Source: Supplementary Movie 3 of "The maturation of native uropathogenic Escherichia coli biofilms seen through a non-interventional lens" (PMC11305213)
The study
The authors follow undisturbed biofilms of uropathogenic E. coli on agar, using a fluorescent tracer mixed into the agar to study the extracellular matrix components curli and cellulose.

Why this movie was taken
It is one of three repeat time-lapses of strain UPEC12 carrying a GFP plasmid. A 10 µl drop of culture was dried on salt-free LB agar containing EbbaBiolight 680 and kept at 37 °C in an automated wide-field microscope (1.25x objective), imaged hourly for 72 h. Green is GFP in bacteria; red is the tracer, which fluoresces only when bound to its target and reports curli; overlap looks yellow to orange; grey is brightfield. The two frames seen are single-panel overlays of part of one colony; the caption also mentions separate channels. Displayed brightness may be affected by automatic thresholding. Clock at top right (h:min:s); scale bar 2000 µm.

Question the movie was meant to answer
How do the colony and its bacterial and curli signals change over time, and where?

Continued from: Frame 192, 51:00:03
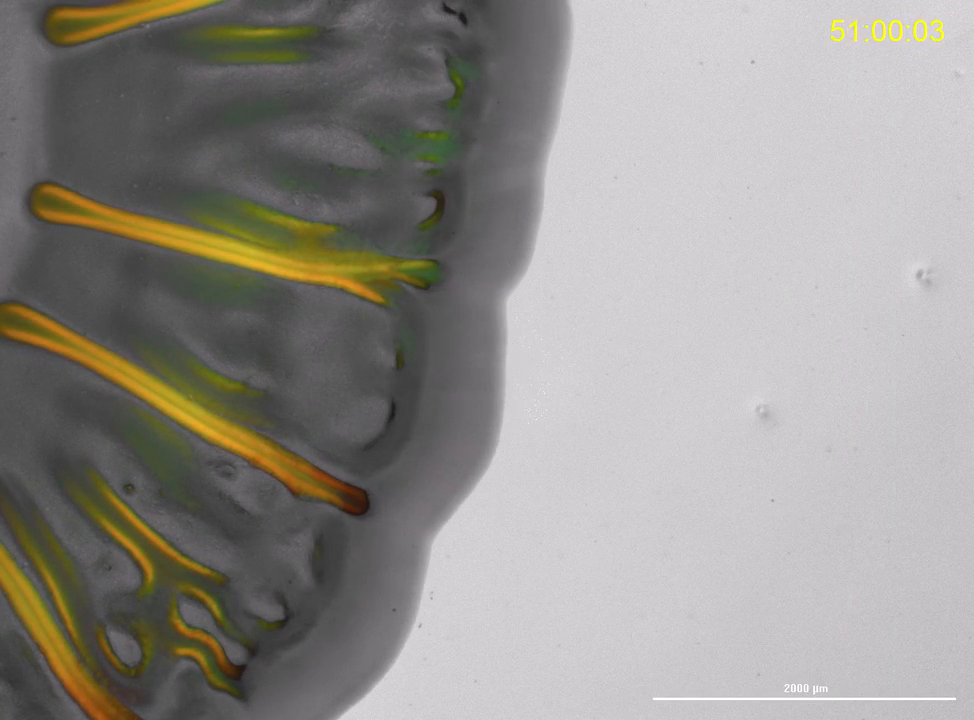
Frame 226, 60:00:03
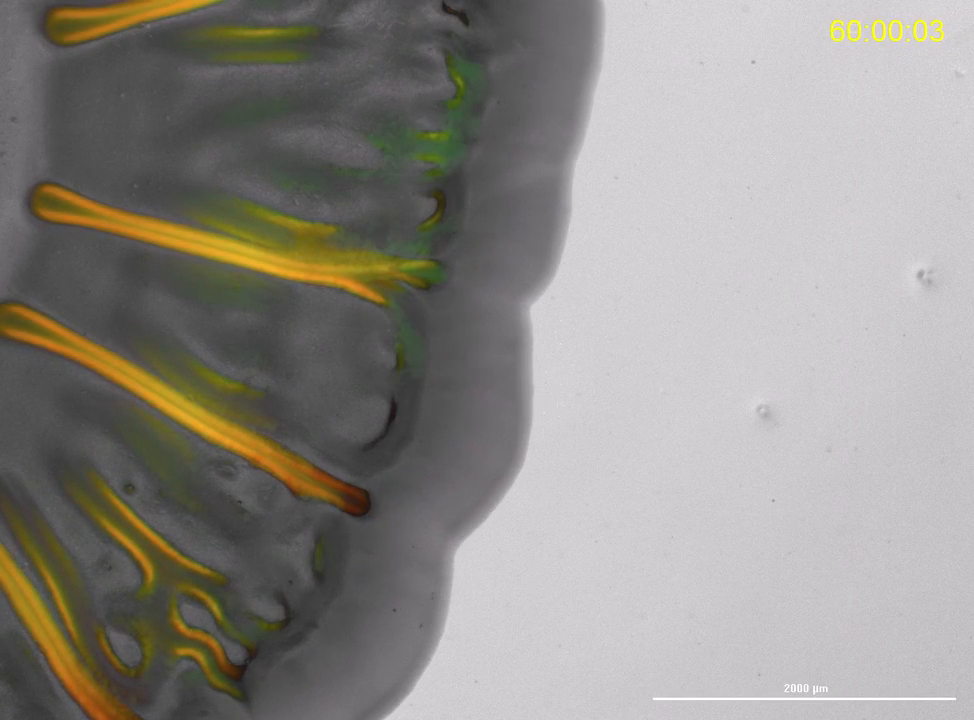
The biofilm's rim is now thickening as well as creeping outward, while the folded interior is essentially locked. The margin advanced about 20 µm per hour, slightly slower than before, yet the fold tips and creases stayed within a few micrometres of their places. The creases therefore now lie roughly 900 µm behind the edge. The rim has also darkened fairly evenly, probably as rim cells add layers while nutrients limit spreading. It has still not buckled, perhaps because it remains thin or poorly cross-linked. Its notches have deepened, to about 150-175 µm, because the lobes between them advance faster.

GFP rose gradually in a diffuse strip along the outer boundary of the folded sheet, linking several creases and spilling beyond them, with almost no matching curli signal outside the creases. Bacteria there may be accumulating, or keeping GFP production active, because they lie near the rim's fresher nutrients, with curli lagging behind. Different display thresholds for the two signals could also hide curli, so this is not proof of matrix-free growth. The GFP-poor fold tip remains curli-weighted, and curli signal still creeps up along the dominant folds while GFP stays level.

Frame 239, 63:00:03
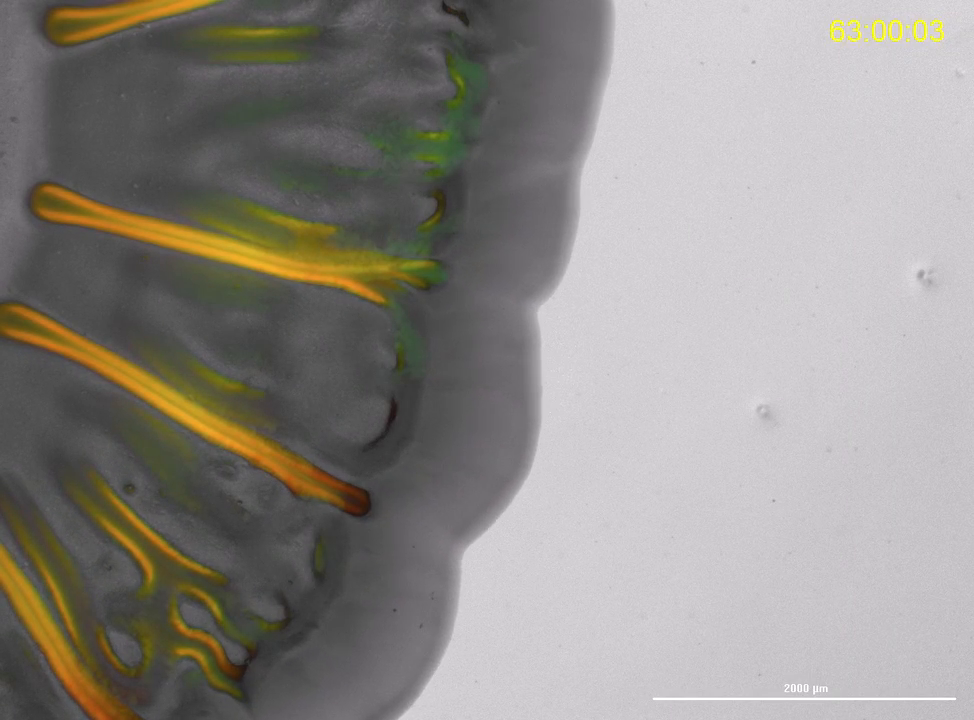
The biofilm continues in the same divided state: rim cells keep extending the colony while the folded interior holds still. The margin advanced about 60 µm in three hours, still about 20 µm per hour, with the agar specks in place. The earlier slowdown therefore does not continue measurably here, probably because the outermost cells still reach enough nutrients in unused agar to grow.

The fold tips and arc-shaped creases did not move, so the new growth was added beyond them without visibly pushing or pulling on the interior. The notches moved outward with the edge although the folds behind them have stopped lengthening, but slightly slower than the lobes beside them, deepening by about 10 µm. The advancing front thus probably inherited its scalloped shape from earlier growth and is amplifying it, perhaps because cells in a notch share nutrients with a lobe on either side.

The diffuse GFP strip brightened only slightly and gained no matching curli signal, and the GFP-poor fold tip stays curli-weighted. If curli lags behind bacteria at that boundary, three hours is too short to show it; low production or display thresholding remains possible.

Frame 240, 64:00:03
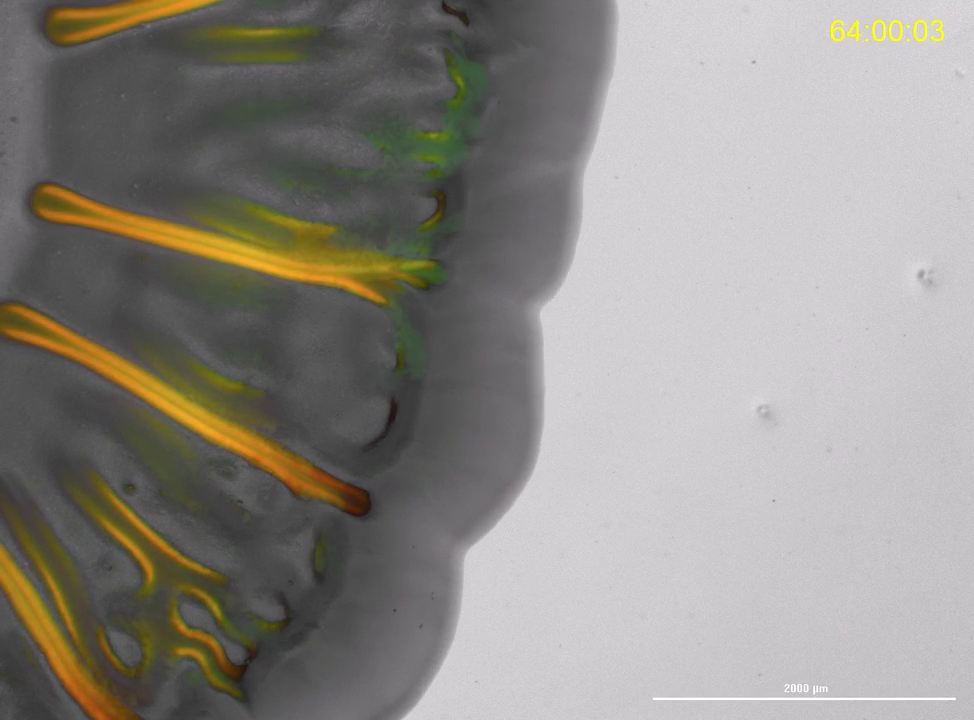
The biofilm changed little in this hour: cells at the rim carried the edge forward by roughly 20 µm, matching the recent pace, while the folded interior stayed put. The specks on the agar, the fold tips and the arc-shaped creases all held their places, so the advance is real growth added at the outside. The notches moved out with the rest of the edge, and their depth hardly changed, as expected over so short an interval.

GFP and curli signals kept the same distribution. The GFP-rich strip at the sheet's outer boundary gained no visible curli, and the GFP-poor fold tip stayed curli-weighted. The strip's small abrupt brightening comes with a slight change across the whole image, and at the same clock hour in another repeat, so it is probably an image-encoding or display effect rather than a burst of GFP. Such stability suggests that, in the folds, matrix gain and loss are slow or balanced on the scale of an hour, as expected for durable amyloid among probably starved cells.

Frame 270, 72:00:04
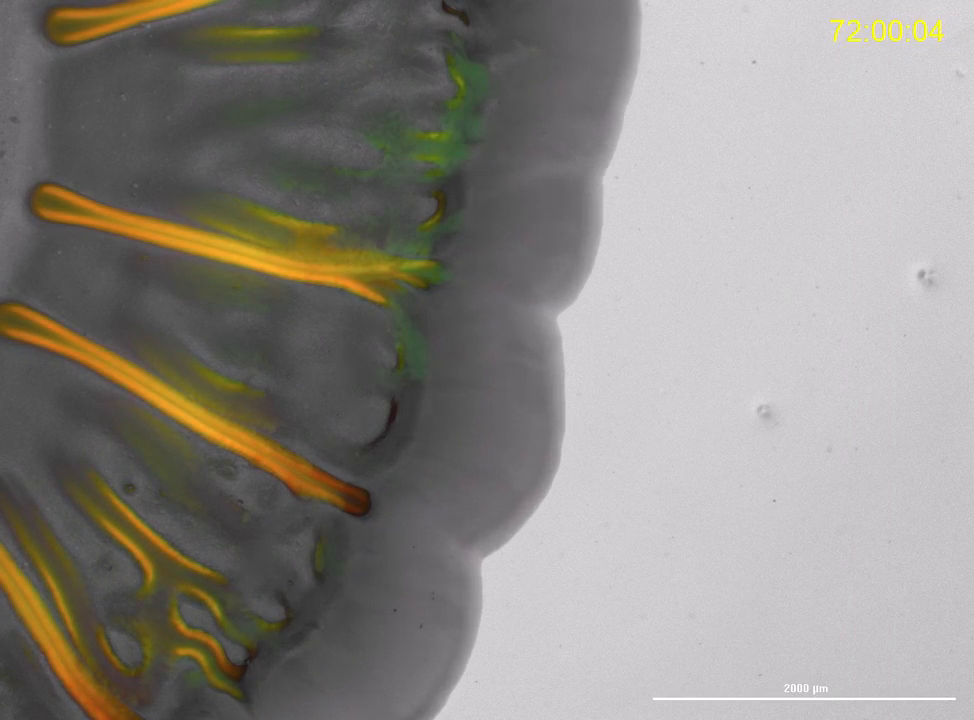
The biofilm ends the movie still growing at its edge, with its folded interior held in place. Rim cells advanced the margin about 150 µm in eight hours, just under 20 µm per hour, so spreading has only marginally slowed since 60 h and has not stopped. The rim also darkened slightly, probably as cells added layers. It is now about 1.1 mm wide beyond the creases yet still unbuckled, so it is probably under too little compression, or too poor in matrix, to fold. Its notches kept deepening, to about 175-220 µm, as the lobes outgrew them.

The fold tips and creases did not move. Curli signal edged up in the dominant folds while GFP stayed level, so curli is at least as durable as the cells' GFP. The GFP-rich strip kept brightening, by about a fifth since 64 h, so its bacteria are probably still multiplying or making GFP. Curli signal strengthened a little in the strip's creases, and only a trace appears in the diffuse material between them. Low curli production by these cells fits, but slow, delayed curli production remains possible, and the display threshold could still hide weak signal there and in the rim.

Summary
UPEC12 cells divided, spread and built a matrix that bound them into a sheet, which buckled as growth continued under constraint. The colony thickened and its margin advanced from about 2 h, without detectable GFP or curli signal until 14 h. Spread ran at about 65-70 µm per hour until 9-10 h, then quickened to about 95 µm per hour from 11 to 15 h. Faint radial ripples appeared at about 12 h and became folds by 14 h; curli signal overlapped GFP in several by 15 h. By 24 h a few dominant folds carried most of both signals. Probably they took up surplus sheet and relaxed their surroundings.

Spread then slowed gradually, from about 70 µm per hour at 24 h to about 40 by 33 h and about 20 after 51 h, probably as nutrients dwindled. Branched and closed ridges appeared from about 28 h, and arc-shaped creases sharpened from about 38–40 h. By 51 h the interior was nearly fixed, with growth continuing in a smooth rim. The folds shifted toward curli signal because curli kept rising while GFP levelled off. At 72 h the margin was still advancing.

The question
The movie answers partly. Colony growth is clear: the margin advanced roughly 3.2 mm over 72 h, and the sheet went from smooth (4 h) to radially folded (24 h) to a locked interior with a growing rim (60 and 72 h). Detectable GFP and curli concentrated in folds and ridges, with GFP and a trace of curli first seen at 14 h and clear overlap by 15 h. In dominant folds curli signal then rose by roughly half from 24 to 72 h while GFP hardly changed, and a GFP-rich strip formed at the folded sheet's outer boundary (60 and 72 h).

Amounts and true onset remain unresolved: thresholding may hide signal in the flat sheet and rim, and folds stack more material. In repeat #2, a curli ring is visible in the still-smooth colony by 10-11 h, before clear folds, so curli here may also have begun before it could be seen.

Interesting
1. One dominant fold's tip became curli-rich and GFP-poor, whereas its forked neighbour stayed GFP-weighted. The tip did not clearly lose GFP: its newest material carried little from the start, while curli rose. Several fold tips in repeat #2 are also strongly curli-weighted, which makes a chance event such as local plasmid loss less likely than conditions at the tip, such as low oxygen or starvation. The difference is clear; its cause is uncertain. Sampling both tips for viability and plasmid retention, and using a chromosomal or oxygen-independent reporter, would separate these.

2. The GFP-rich strip kept brightening from 60 to 72 h, yet outside its creases it gained only a trace of curli signal. Its cells may be active but make little curli, or make it late. GFP-rich patches also appear in repeat #1 but not in repeat #2, so the strip is not a constant feature. I am moderately sure of the pattern, less of the meaning. A *csgBAC* promoter reporter, with fixed-threshold separate channels and sections, would test it.

3. The rim reached about 1.1 mm beyond the creases without buckling, and its notches deepened to about 175-220 µm although the folds behind them had stopped. The rim may be matrix-poor or under little compression, with lobes that began at the folds and then outgrew the notches between them. The behaviour is clear; the mechanism is a guess. Indentation and height mapping of rim and interior, cuts to release stress, and curli and cellulose mutants would test it.

